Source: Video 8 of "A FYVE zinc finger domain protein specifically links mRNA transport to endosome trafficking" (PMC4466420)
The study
The authors work with the corn smut fungus Ustilago maydis, which can be switched from yeast-like growth to long hyphae by changing the nitrogen source. They study Upa1, a protein with several predicted interaction motifs (including a PAM2 motif near its N-terminus), ankyrin repeats, and FYVE and RING domains near its C-terminus. They ask where it is in the cell and what each part does.

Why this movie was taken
It is one of a set of movies of shortened or mutated Upa1 versions, used to map which parts of the protein matter for its location in the hypha. Here a living hypha of laboratory strain AB33 expresses Upa1ΔN2-Gfp, which lacks the first 337 amino acids (number from the caption), including the PAM2 motif, but keeps the FYVE and RING domains. Gfp is fused to the C-terminus and reports where this version is. Single panel, displayed inverted (dark = Gfp signal). 200 ms exposure, 150 frames, printed clock in seconds from 0 to 29.8. Scale bar 10 µm.

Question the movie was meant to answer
How is the Gfp signal of this truncated protein distributed along the hypha, and does any of it move, and if so how?

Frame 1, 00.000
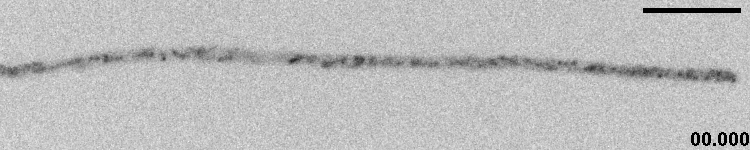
Ustilago hyphae grow at the tip, and they depend on long-distance traffic to supply it. In this fungus, early endosomes are known to shuttle both ways along microtubules, driven by kinesin-3 toward plus ends and dynein toward minus ends. They also carry mRNAs and associated proteins. A FYVE domain typically binds PI3P, the lipid that marks early endosomal membranes, while PAM2 motifs typically bind the MLLE domain of poly(A)-binding protein, offering a possible link between endosomes and mRNA cargo. Upa1ΔN2-Gfp has lost its first 337 residues, including PAM2, but keeps FYVE and RING. The experiment therefore asks whether the remaining protein can still find endosomes and travel with them.

At time zero, the truncated protein occupies the whole visible hypha, roughly 75 µm, up to an end that is probably the growing tip. Gfp forms small, irregular foci and short clusters over a weaker cytoplasmic haze, with no single dominant accumulation. The foci fit protein concentrated on membrane compartments, and the haze fits an unbound pool or out-of-focus foci. Endosomal identity cannot be settled without a co-marker, and one 200 ms exposure cannot show movement. If these are shuttling endosomes, individual foci should run processively along the hypha at micrometres per second.

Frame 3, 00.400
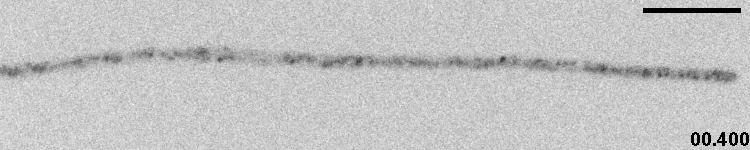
The Upa1ΔN2-Gfp pool is already rearranging locally within 0.4 s, while its overall spread along the hypha stays the same. About 45 µm behind the probable tip, a strong elongated focus weakens over successive exposures. About 24 µm behind the tip, a compact focus becomes sharper. Other clusters, including one mid-hypha and several near the tip, hold roughly their positions. The protein therefore seems to sit on a mixture of quickly changing and more persistent structures.

Short shuttling steps could produce this: a carrier moving at about 2 µm/s, typical of early endosomes in this fungus, would travel only about 0.8 µm in this time. Foci separating, overlapping or leaving the focal plane would look similar, and they are too crowded for me to match one confidently from exposure to exposure. The changes suggest mobile carriers but do not yet show a directed run, so motor-driven transport without PAM2 still needs a longer track.

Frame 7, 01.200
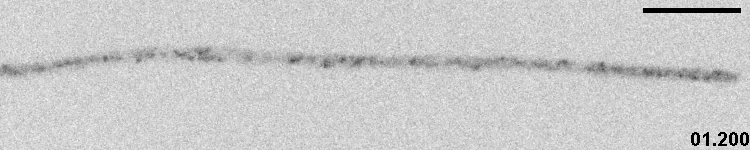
At least part of the Upa1ΔN2-Gfp pool now travels processively, the directed run missing from the earlier notes. About 57 µm behind the probable tip, one focus advances tipward by roughly 0.4 µm per exposure, from about 57.5 to 56 µm between 0.4 and 1.2 s (about 2 µm/s). A compact focus near 53 µm stays put meanwhile, and a fainter patch beyond it shifts tipward at a similar pace, from about 51.5 to 50 µm. Closer to the tip, another focus runs from about 20.5 to 17.5 µm in the same 0.8 s, nearer 3 µm/s. Neighbours behaving so differently argue against whole-cell drift or bulk cytoplasmic flow, and steady steps in one direction argue against diffusion.

The speeds fit early endosomes carried by motors on microtubules, so the truncated protein probably still binds them, perhaps through FYVE, without PAM2. Direction alone does not identify the motor, because most endosome traffic in this fungus uses bundles of oppositely oriented microtubules (PMC4148197). About 26 µm behind the tip, another focus creeps rearward by under 1 µm, too little to establish a run. Persistent foci may be paused or tethered carriers.

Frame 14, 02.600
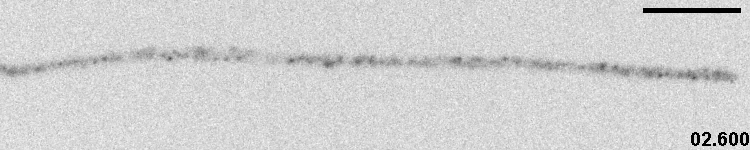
The Upa1ΔN2-Gfp carrier described earlier continues its tipward run, strengthening the case for motor-driven transport without PAM2. It advances about 2.5 µm in 1.4 s (roughly 1.8 µm/s, much as before), from about 56 to 53.5 µm behind the probable tip. On the way it passes a cluster near 54.5 µm that stays put, and where they overlap at about 2 s the combined signal is briefly strongest. The carrier nearer the tip also keeps going, from about 17.5 to 14 µm at 2.5-3 µm/s, so it has now covered over 6 µm without turning. Free diffusion would not give such sustained one-way paths.

The compact focus ahead of the first carrier, earlier stationary, creeps tipward by about 0.6 µm, so the gap between them shrinks from about 3 to 1 µm. Two speeds within a few micrometres fit separate carriers with different motor engagement or tethering, rather than shared cytoplasmic flow.

A faint focus probably moves rearward as well, reaching about 50 µm by 2.0 s, but it is too weak to count as a firm rearward run. No strong apical cap forms. Endosomal identity and FYVE-dependent binding remain inferences.

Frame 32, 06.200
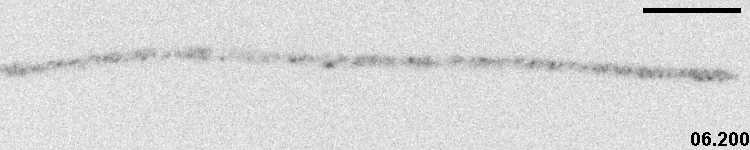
The truncated Upa1 now makes a long rearward run as well as tipward ones, so bidirectional transport is clear. From about 55 µm behind the probable tip, one focus moves steadily rearward to 63-64 µm between 2.6 and 6.2 s, roughly 8 µm at 2.3 µm/s. Motors easily explain such a straight, constant-speed path; diffusion does not. Dynein is a candidate, but in mixed-polarity bundles kinesin-3 could also drive it.

The tipward carrier and the slower focus ahead of it can no longer be told apart by about 3.2 s. The resulting focus moves from about 52.5 to 51 µm by 4.4 s, then turns and returns to about 53 µm by 6.2 s at roughly 0.9 µm/s, dimming as it goes. In this fungus early endosomes are known to turn either by hopping between oppositely oriented microtubules on kinesin-3 or by picking up dynein (PMC4148197). The cluster near 54.5 µm stays put, so whole-cell drift is unlikely.

Near the apex the earlier tipward carrier goes from 14 to 8 µm by 4.4 s, and probably the same one lies about 4 µm from the end at 5.8 s. Another focus leaves that region, from about 4.5 to 9.5 µm at roughly 2 µm/s. Traffic thus enters and leaves the tip region without building a cap.

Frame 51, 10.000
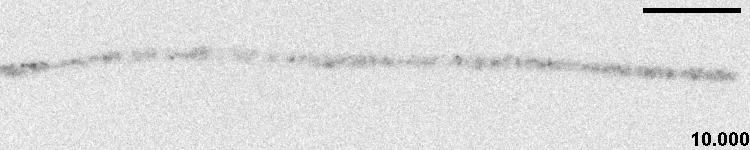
The truncated Upa1 completes a turn near the probable tip: a carrier arrives, pauses and leaves. A bright focus moves from about 3.5 to 2.7 µm behind the end by 6.8 s, holds there until about 7.6 s, then goes rearward, passing 5.5 µm at about 9 s and reaching 7 µm by 10.0 s, roughly 1.5 µm/s with a short hesitation. This suits a kinesin-3-borne endosome that reaches microtubule plus ends and is handed to dynein; in this fungus apical plus ends are known to concentrate dynein for such loading (PMC4148197). The motors themselves are not reported here.

The rearward run in the distal hypha goes on. It passes the fixed focus near 64.5 µm and reaches 66.5 µm at about 7.4 s, where a tipward carrier coming from the rear meets it. One focus then continues rearward to about 72 µm by 10.0 s at 2-2.5 µm/s. It is probably the same carrier, although the two could have exchanged there.

Tipward traffic runs at the same time: one focus goes from about 26 to 18.5 µm between 6.2 and 9.4 s (about 2.4 µm/s). Opposite runs at similar speeds, past foci that stay in place, argue against cytoplasmic flow. No apical cap forms.

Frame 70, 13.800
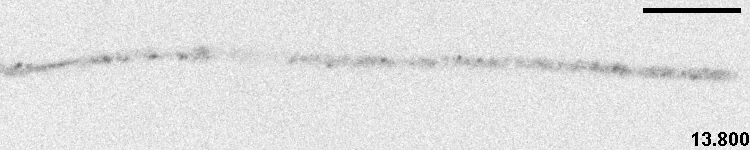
The truncated Upa1 keeps running both ways, and carriers moving in opposite directions meet. A faint focus travels rearward from about 50 µm behind the probable tip, crossing the fixed focus near 54.5 µm, and at 12.4 s meets another that has crept tipward from about 57.5 to 56.5 µm. Their overlap makes one of the strongest spots in the hypha. One focus then continues rearward to about 58 µm at 13.2 s and 59.5-60 µm at 13.8 s (roughly 2.2 µm/s), while a second stays near 56.5 µm. The simplest reading is that the rearward carrier passed through a slower one, though an exchange at the meeting point cannot be excluded. The brightening therefore need not mean new Upa1 binding.

About 12 µm behind the tip, a compact focus appears at 12.0 s and foci then move rearward, one reaching about 13.3 µm at 13.2 s; another lies at about 12.2 µm at 13.8 s. Other rearward traffic goes from about 19 to 26 µm (2.3 µm/s).

Tipward runs go from about 42 to 36.5 µm (10.4-12.6 s) and from 39 to 31 µm (10.2-13.4 s), both near 2.4 µm/s. The 42 µm site is bright at 10.4-10.6 s as the first of these sets off. No apical cap forms.

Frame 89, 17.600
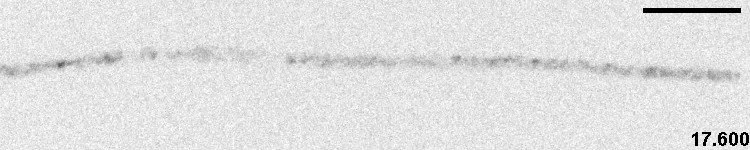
The truncated Upa1 makes several long rearward runs, so motor-driven transport continues across much of the hypha. One focus goes from about 36 to 44 µm behind the probable tip between 13.8 and 17.6 s (about 2 µm/s). Closer to the tip, two foci follow each other rearward from the 12-16 µm region at about 2.5 µm/s; the leading one is probably near 23.5 µm by 17.4 s, and the other near 20.5 µm by 17.6 s. The clusters seen there earlier thus disperse at least partly because carriers leave, rather than through loss of bound protein. Departures from the region behind the tip would be expected of endosomes taken over by dynein, although the motor is not visible.

Elsewhere a carrier stops. The tipward focus last seen near 31 µm reaches about 28.5 µm by 14.2 s, and a focus then holds there through 17.6 s, with a peak at about 15.8 s that is probably overlap or better focus. This suggests that a running carrier can be parked.

About 64 µm behind the tip, a rearward focus coming from 61.5 µm joins the fixed one by 14.8 s, which explains the brighter group there. There is still no apical cap.

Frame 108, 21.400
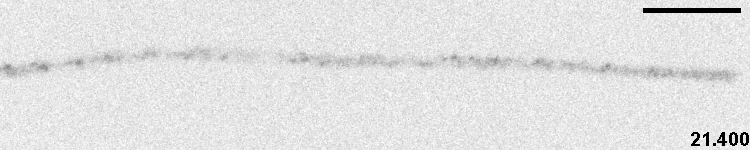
The truncated Upa1 continues long runs through the middle of the hypha and shorter ones in its rear part. A focus travels rearward from about 37 to 44 µm behind the probable tip between 17.8 and 21.4 s (1.9 µm/s); it makes the bright spot near 41 µm at 19.6 s. Another, the rearward carrier last near 20.5 µm, reaches about 27.5 µm by 20.2 s at roughly 2.5 µm/s, where it meets the parked focus and gives a brief peak at about 28 µm. These peaks therefore mark carriers passing or meeting. A tipward focus moves from about 21 to 17 µm between 19.2 and 21.4 s, so both directions are used at once.

About 69 µm behind the tip, a strong focus moves rearward to 70.5 µm by 18.8 s, about 1.2 µm/s. From 19.4 s a focus moves tipward from about 70.5 to 67 µm by 21.4 s (1.7 µm/s), while another goes the opposite way past it, to about 71 µm. The first could be the same carrier after a turn, but the crossing leaves identities open. The focus near 64.5 µm stays put throughout, so the hypha is not drifting.

Gfp still reaches the tip without building a cap.

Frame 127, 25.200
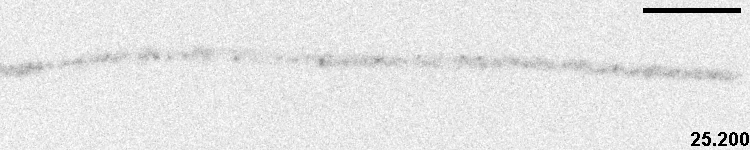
The truncated Upa1 is still carried over long distances in both directions. One focus moves rearward from about 30 to 36.5 µm behind the probable tip between 21.4 and 25.2 s (1.7 µm/s). Facing it, a focus held near 45 µm until about 23.4 s sets off tipward and reaches 42.4 µm by 25.2 s (1.5 µm/s). The strong signal near 42 µm at 25.2 s is thus a passing carrier, not renewed gathering at a fixed site. Starting from a standstill suggests that a paused carrier re-engaged its motors.

In the rear hypha two carriers probably cross about 73 µm behind the tip at 22.0-22.4 s. One comes tipward from 74.4 µm and joins the signal near 72 µm; the clearer one then goes rearward from 73 to about 75 µm by 23.6 s, where the view ends. A cluster remains at 71-72 µm.

Nearer the tip, a tipward focus reaches about 14 µm by 22.8 s, and one leaves rearward from there at about 24 s. A turn is plausible, though a pause and overlap obscure it. The focus near 28 µm peaks at 23.2 s and then persists more weakly while another moves tipward from it, to about 26.5 µm by 25.2 s. No apical cap forms.

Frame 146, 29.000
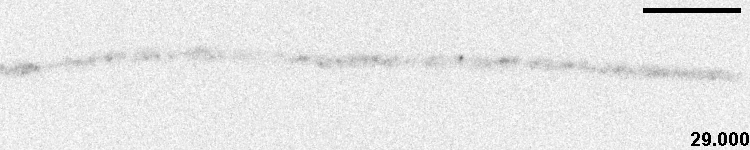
The truncated Upa1 shows a sustained tipward run in mid-hypha while carriers behind the tip meet and part. The focus that had reached 42.4 µm behind the probable tip goes on to about 37 µm by 29.0 s at a steady 1.4-1.5 µm/s. The weakening of signal near 42 µm is its departure. Rearward carriers pass it: one goes from about 38.5 to 44.5 µm between 26.2 and 29.0 s, roughly 1.9 µm/s. Opposite runs within the same few micrometres fit bundled microtubules of opposite polarity, or motors of opposite direction on the same track.

About 26.5 µm behind the tip, a focus creeps to 25 µm by 26.8 s, meets a focus arriving from the tip side, and two foci then separate. One goes rearward through about 26.4 µm at 27.8 s to 28 µm by 28.4 s (1.8 µm/s), and the focus there becomes compact and intense. The other continues slowly tipward to about 24 µm. The peak near 28 µm thus follows an arrival, supporting the earlier idea that carriers can stop at this place.

Closer to the apex, a focus that had sat near 12.4 µm leaves rearward at about 26.2 s and reaches 17 µm by 29.0 s (1.7 µm/s). No apical cap forms. Mobility without PAM2 is supported; FYVE-dependent endosome binding remains an inference.

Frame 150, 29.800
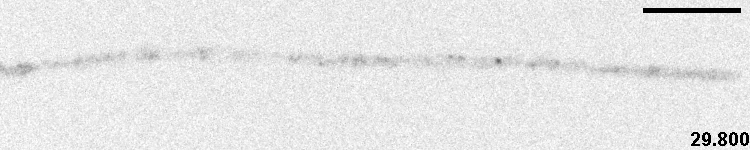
Several truncated Upa1 carriers carry on their own runs in the last 0.8 s, in both directions. The rearward one near 17 µm behind the probable tip reaches 18.5 µm (about 1.8 µm/s), and the one near 44.5 µm reaches 45.4 µm (about 1.1 µm/s). Both had been moving rearward since before 29.0 s, so they did not start together. Between them the tipward carrier moves on from about 37 to 36 µm, while foci near 31.5 and 42.6 µm stay put. Such different behaviour at the same moment argues against shared flow or sliding of the whole microtubule array, and the still tip excludes whole-cell drift.

The focus about 24 µm behind the tip, which had been edging tipward, turns after 29.2 s and moves back about 0.6 µm (near 1 µm/s), becoming the most compact and intense in the hypha. Its brightening may come from overlap or sharper focus. The 28 µm focus holds its place but weakens as a fainter one separates rearward to about 29.3 µm, as if a carrier were leaving.

Overall, the truncated protein stays punctate along the hypha, moves both ways and forms no apical cap. PAM2 and the rest of the first 337 residues therefore seem dispensable for carrier association; endosomal identity and the FYVE role still need co-markers and mutants.

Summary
*Ustilago* hyphae are known to distribute mRNAs and proteins on early endosomes, which kinesin-3 and dynein carry along microtubules (PMC4148197). Upa1ΔN2-Gfp lacks PAM2 but keeps FYVE, which probably lets it bind these membranes. Throughout 0-29.8 s the truncated protein occupies the visible hypha as many small foci over a weaker haze. The last 5 µm hold somewhat more signal than the rest, but no compact apical cap builds up. Foci run both ways, mostly at about 1.5-3 µm/s and often for 5-10 µm or more. Clear examples are a rearward run from 54 to 66 µm behind the probable tip that probably continues to 72 µm (2.2-10.0 s), rearward runs from 35 to 44 µm (13.2-17.6 s) and 28 to 38 µm (20.2-25.8 s), and tipward runs from 26 to 18 µm (6.2-9.4 s) and 45 to 36 µm (23.4-29.8 s). Some carriers turn, including one that pauses 2.7 µm from the end and leaves rearward (6.6-10.0 s). Other foci stay fixed throughout, near 64.5, 54.5 and 45.5 µm for instance, which argues against drift or bulk flow. Many brief peaks mark carriers crossing one another or meeting fixed foci. Overall signal falls by more than half, probably largely by bleaching, so gradual dimming need not mean protein loss.

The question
The movie answers the distribution part clearly: Upa1ΔN2-Gfp is punctate along the whole hypha, with a diffuse or unresolved background and no tip cap (0.0, 13.8 and 29.8 s). It also answers the movement part: part of the protein moves processively in both directions throughout the recording, while other foci creep, pause or stay. Crowding still prevents a reliable mobile fraction, and identities can be lost where foci cross. The first 337 residues, including PAM2, therefore seem dispensable for association with moving carriers. This movie alone cannot show that the carriers are endosomes or that FYVE recruits the protein. In the same study's other recordings, full-length Upa1-Gfp runs both ways at similar speeds, its foci are fixed after benomyl treatment, and a version without FYVE and RING is spread evenly; these support microtubule-based transport and a role for that C-terminal part. Whether motility equals that of the full-length protein cannot be judged from one hypha.

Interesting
1. A carrier seems to park about 28.5 µm behind the probable tip at 14.2 s; a focus stays near there afterwards, and others arrive or depart (20.2, 23.4, 28.4 s). A preferred pausing site, perhaps a microtubule overlap or organelle contact, would explain this. The recurrence is moderately certain, its cause unknown. The similar peaks near 42 µm owe much to passing carriers. Labelled tubulin with an endosome marker in several hyphae would test this.

2. A stretch about 46-53 µm behind the tip stays poor in Gfp, and its signal is also spread more widely across the hypha, yet carriers cross it at normal speed (for example 9.6-12.4 s). A large organelle, such as a nucleus or vacuole, might exclude the haze, or the hypha may lie out of focus there; either way the transport tracks continue through. I am fairly sure of the weak signal, not the reason. Organelle markers and z-stacks would decide.

3. The carrier that pauses about 1 s near the tip and then leaves (6.6-10.0 s) behaves as expected if dynein waiting at apical plus ends captures arriving endosomes, as known in this fungus (PMC4148197). I am confident of the turn, less so of the motor. Imaging with labelled dynein, and conditional dynein mutants, would show whether the handover takes place there.

